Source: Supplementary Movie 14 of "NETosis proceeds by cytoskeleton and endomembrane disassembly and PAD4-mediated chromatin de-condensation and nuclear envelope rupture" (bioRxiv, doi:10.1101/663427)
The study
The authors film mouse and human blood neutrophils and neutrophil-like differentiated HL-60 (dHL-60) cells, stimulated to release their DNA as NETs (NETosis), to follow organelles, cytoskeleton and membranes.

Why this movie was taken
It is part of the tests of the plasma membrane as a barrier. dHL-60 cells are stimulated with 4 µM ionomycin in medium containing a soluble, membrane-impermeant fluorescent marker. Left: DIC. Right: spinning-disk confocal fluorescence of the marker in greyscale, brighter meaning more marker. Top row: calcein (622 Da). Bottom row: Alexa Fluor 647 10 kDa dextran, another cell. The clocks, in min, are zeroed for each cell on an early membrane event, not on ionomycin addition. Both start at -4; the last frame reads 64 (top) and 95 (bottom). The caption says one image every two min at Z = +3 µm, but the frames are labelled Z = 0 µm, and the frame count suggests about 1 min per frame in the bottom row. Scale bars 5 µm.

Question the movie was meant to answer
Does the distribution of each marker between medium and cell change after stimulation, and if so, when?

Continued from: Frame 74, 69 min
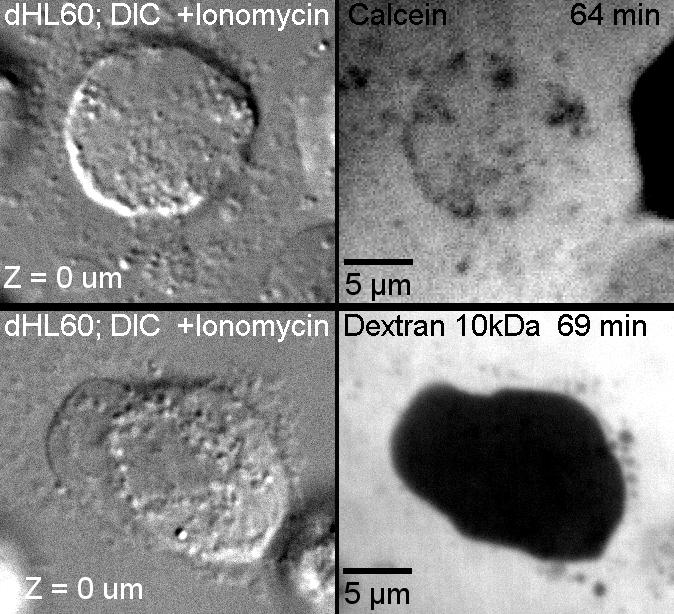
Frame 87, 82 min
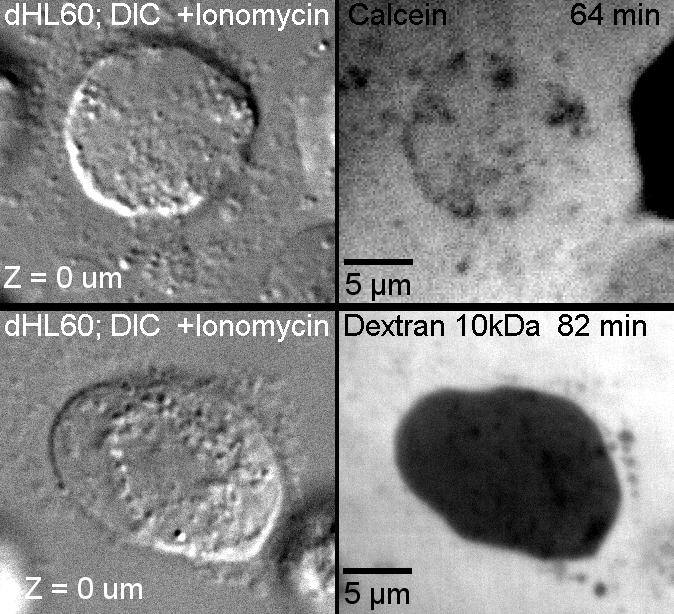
The dextran cell's plasma membrane now admits the 10 kDa marker. Its interior is barely above black until about 72 min, then greys steadily, reaching roughly 6% of the medium's display level at 77 min and 12% at 82 min, while the medium does not brighten, so this is not the display change seen before. Dextran is still far below the medium level, which fits slow entry through limited openings rather than rupture. As the cytosol greys, small dark bodies and a larger patch at the cell's lower corner stand out, probably organelles that still exclude dextran. No nucleus appears in outline, but intact nuclear pores would also pass 10 kDa, so this does not show nuclear breakdown.

The notch in its upper margin grows shallower and the outline smoother, though a slight dip remains at 82 min. The cell's footprint shrinks by about 3% meanwhile, so swelling in this plane is not the cause; loss of cortical support is likelier. Entry on this clock comes much later than calcein's at 27-30 min, which fits openings that enlarge with time, though cell-to-cell variation could also explain it. The calcein panel remains held at 64 min.

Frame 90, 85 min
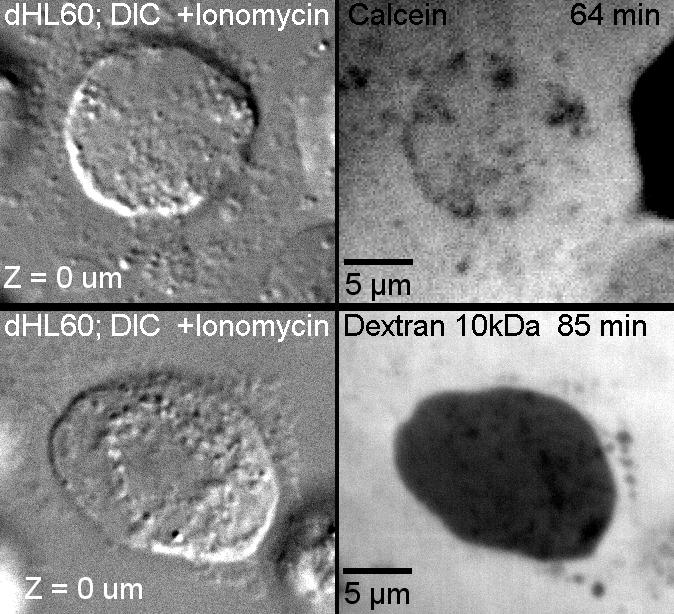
The dextran cell's plasma membrane stays leaky, and entry is still slow: its interior creeps from roughly 12% to 15% of the medium's display level between 82 and 85 min, so there is no sudden rupture. The darker bodies and the patch at its lower corner keep their places, consistent with organelles that still exclude dextran. DIC shows the granules still ringing a smooth central area, with no visible DNA release.

The cell margin is reshaping more than its contents. The last shallow dip in the upper edge fills out, while the granule-free side flattens and dents by 84-85 min and the opposite edge draws in slightly, so the footprint keeps shrinking a little. An out-of-focus body, probably another cell, approaches the dented side in DIC at the same time. It may be pressing on a cortex already softened by actin loss, although internal tension or slight tilting could also explain the dent.

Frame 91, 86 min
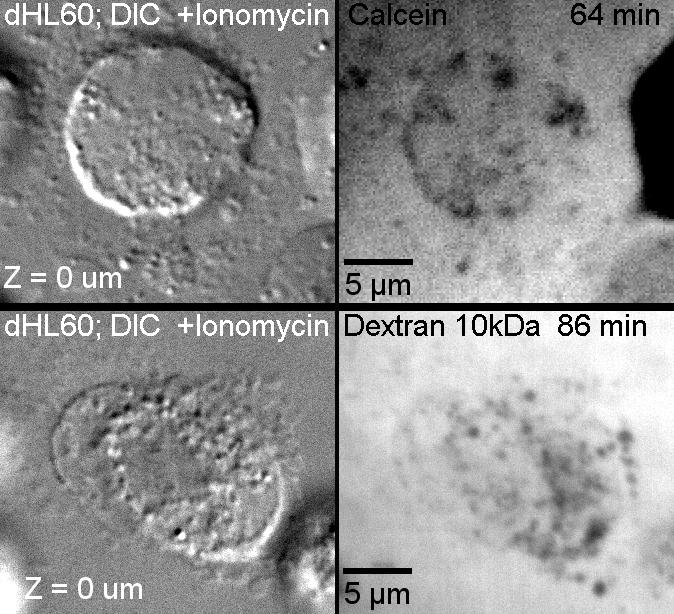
The dextran cell's plasma membrane now ruptures. After about ten minutes of slow seepage, its interior jumps within one minute from near-black to almost the medium level. The medium barely changes, so this is real entry through one or more large openings, not a brightness change. Two phases are now visible in this cell: a limited leak, then abrupt failure, perhaps where a softened, swollen membrane tears.

In DIC the margin loses much of its relief, and stretches of it can no longer be traced, as expected if soluble cytosolic proteins escape and the interior's refractive index approaches the medium's. Thin arcs persist at both ends, so the cell has opened without disintegrating. Granules and the lower-corner patch stay nearly in place and remain darker, probably closed organelles still excluding dextran and held by a residual meshwork. The smooth central area, possibly nuclear or chromatin-rich, fills too. DNA release cannot be judged because DNA is unlabelled.

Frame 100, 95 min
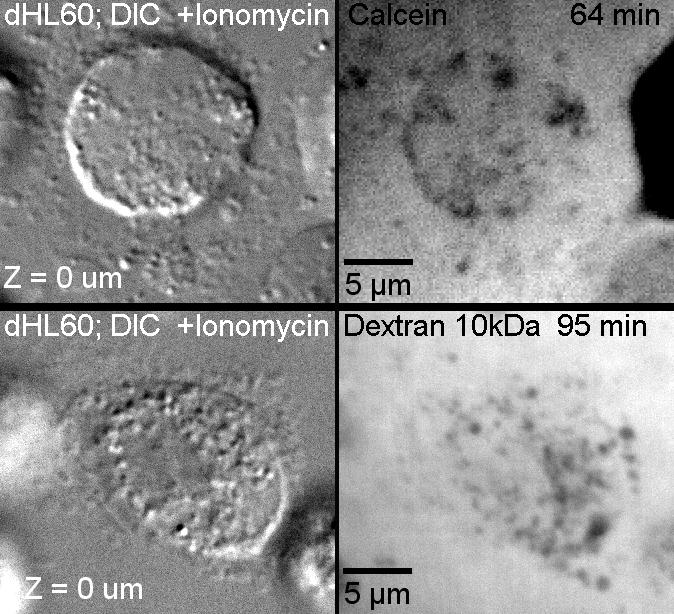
The dextran cell's rupture is not repaired: its interior stays at nearly the medium level to 95 min, even as the medium itself dims slightly. The remaining grey haze between the granules thins a little, so dextran is probably completing its equilibration through an opening that does not reseal.

The membrane remnant keeps coming apart on the granule-free side. The thin arc there is mostly lost from DIC by 88 min, leaving faint fragments and a small, pale ring that may be a resealed membrane vesicle. The opposite, bright-edged margin still stands, so breakdown is uneven. Loss of soluble protein, and thus of refractive contrast, could also hide membrane that is still present.

Granules and the lower-corner patch hold their positions around the smooth central area and still appear dextran-poor. A residual cytoskeletal or chromatin meshwork probably traps them. Chromatin may have spread unseen, because DNA is unlabelled.

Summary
A neutrophil's plasma membrane, supported by cortical actin, keeps cytosol and medium separate. After ionomycin, which carries calcium into the cell, both filmed cells remodelled this membrane well before it leaked. The dextran cell pulled in and rounded up, mostly between -1 and 1 min, and marker-excluding bodies, probably shed microvesicles, appeared around it from 0-1 min. Its footprint then widened again by about a fifth until about 52 min. The calcein cell lost most of its vacuoles by about 23 min. Both cytosols still excluded marker at 24 min.

Calcein began entering between about 26 and 27 min. Between 31 and 32 min the calcein cell's raised central body vanished from DIC, probably as the nucleus lost its boundary. Calcein rose slowly and ever more gently, to about half the medium level at 36 min, three-quarters at 47 min and nearly nine-tenths at 61-64 min, without a sudden rupture.

The dextran cell was essentially sealed until about 68-72 min, leaked slowly to about 15% of the medium level at 85 min, then ruptured between 85 and 86 min. It stayed filled to 95 min, with granules largely in place. DNA release cannot be judged, because DNA is unlabelled.

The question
Yes, both distributions change, from exclusion to near-equilibration. The -4 and 24 min frames show cytosols without net entry; 30-32 min shows calcein entering, 47 min partial filling and 64 min near-equality. Dextran is almost wholly excluded at 69 min, has entered faintly by 82 min and fills the cell at 86-95 min.

The movie answers the question clearly for these two cells. Alone it only partly supports a barrier that fails first for small and later for larger molecules: each marker is in a different cell, clocks are zeroed separately, and neighbours leak at very different times. A companion movie from the same study supplies the missing comparison: in one human neutrophil calcein is marked as entering by 72 min and 10 kDa dextran by 106 min, and in one dHL-60 cell 10 kDa dextran precedes 70 kDa by about ten minutes. Drifting brightness and saturated medium make calcein levels here approximate; they rest on taking the sealed neighbours as zero.

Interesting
First, the dextran cell seeped for ten minutes or more, then filled within one. Small pores may precede tearing of a weakened membrane; in other neutrophils, swelling chromatin rounds the cell and supplies pressure enough to break it (PMC6138659). I am confident of the two phases, unsure of the mechanism. Filming several marker sizes and DNA together in one cell, with pore formation (for example gasdermin D) or membrane repair blocked, would test it.

Second, granule-like clusters stayed marker-poor and in place after the cytosol filled, the clearest one in the calcein cell at about half the medium level. Their membranes may survive and a meshwork may hold them, although dense contents could also exclude marker. I am moderately confident. Granule-membrane and lumen labels, with actin, vimentin and DNA labels, would separate these.

Third, the calcein cell's central body collapsed about five minutes after leak onset. In a DNA-labelled companion cell, the same sudden loss of a rounded body from DIC coincided with DNA flooding the cytoplasm, so a nuclear rupture is likely here. Leakage might promote nuclear failure through ion entry and swelling, or both might follow from calcium. The order is fairly clear; causation is a guess from one cell. Lamin and DNA labels with calcein, in many cells and with osmotic protection, would test this.

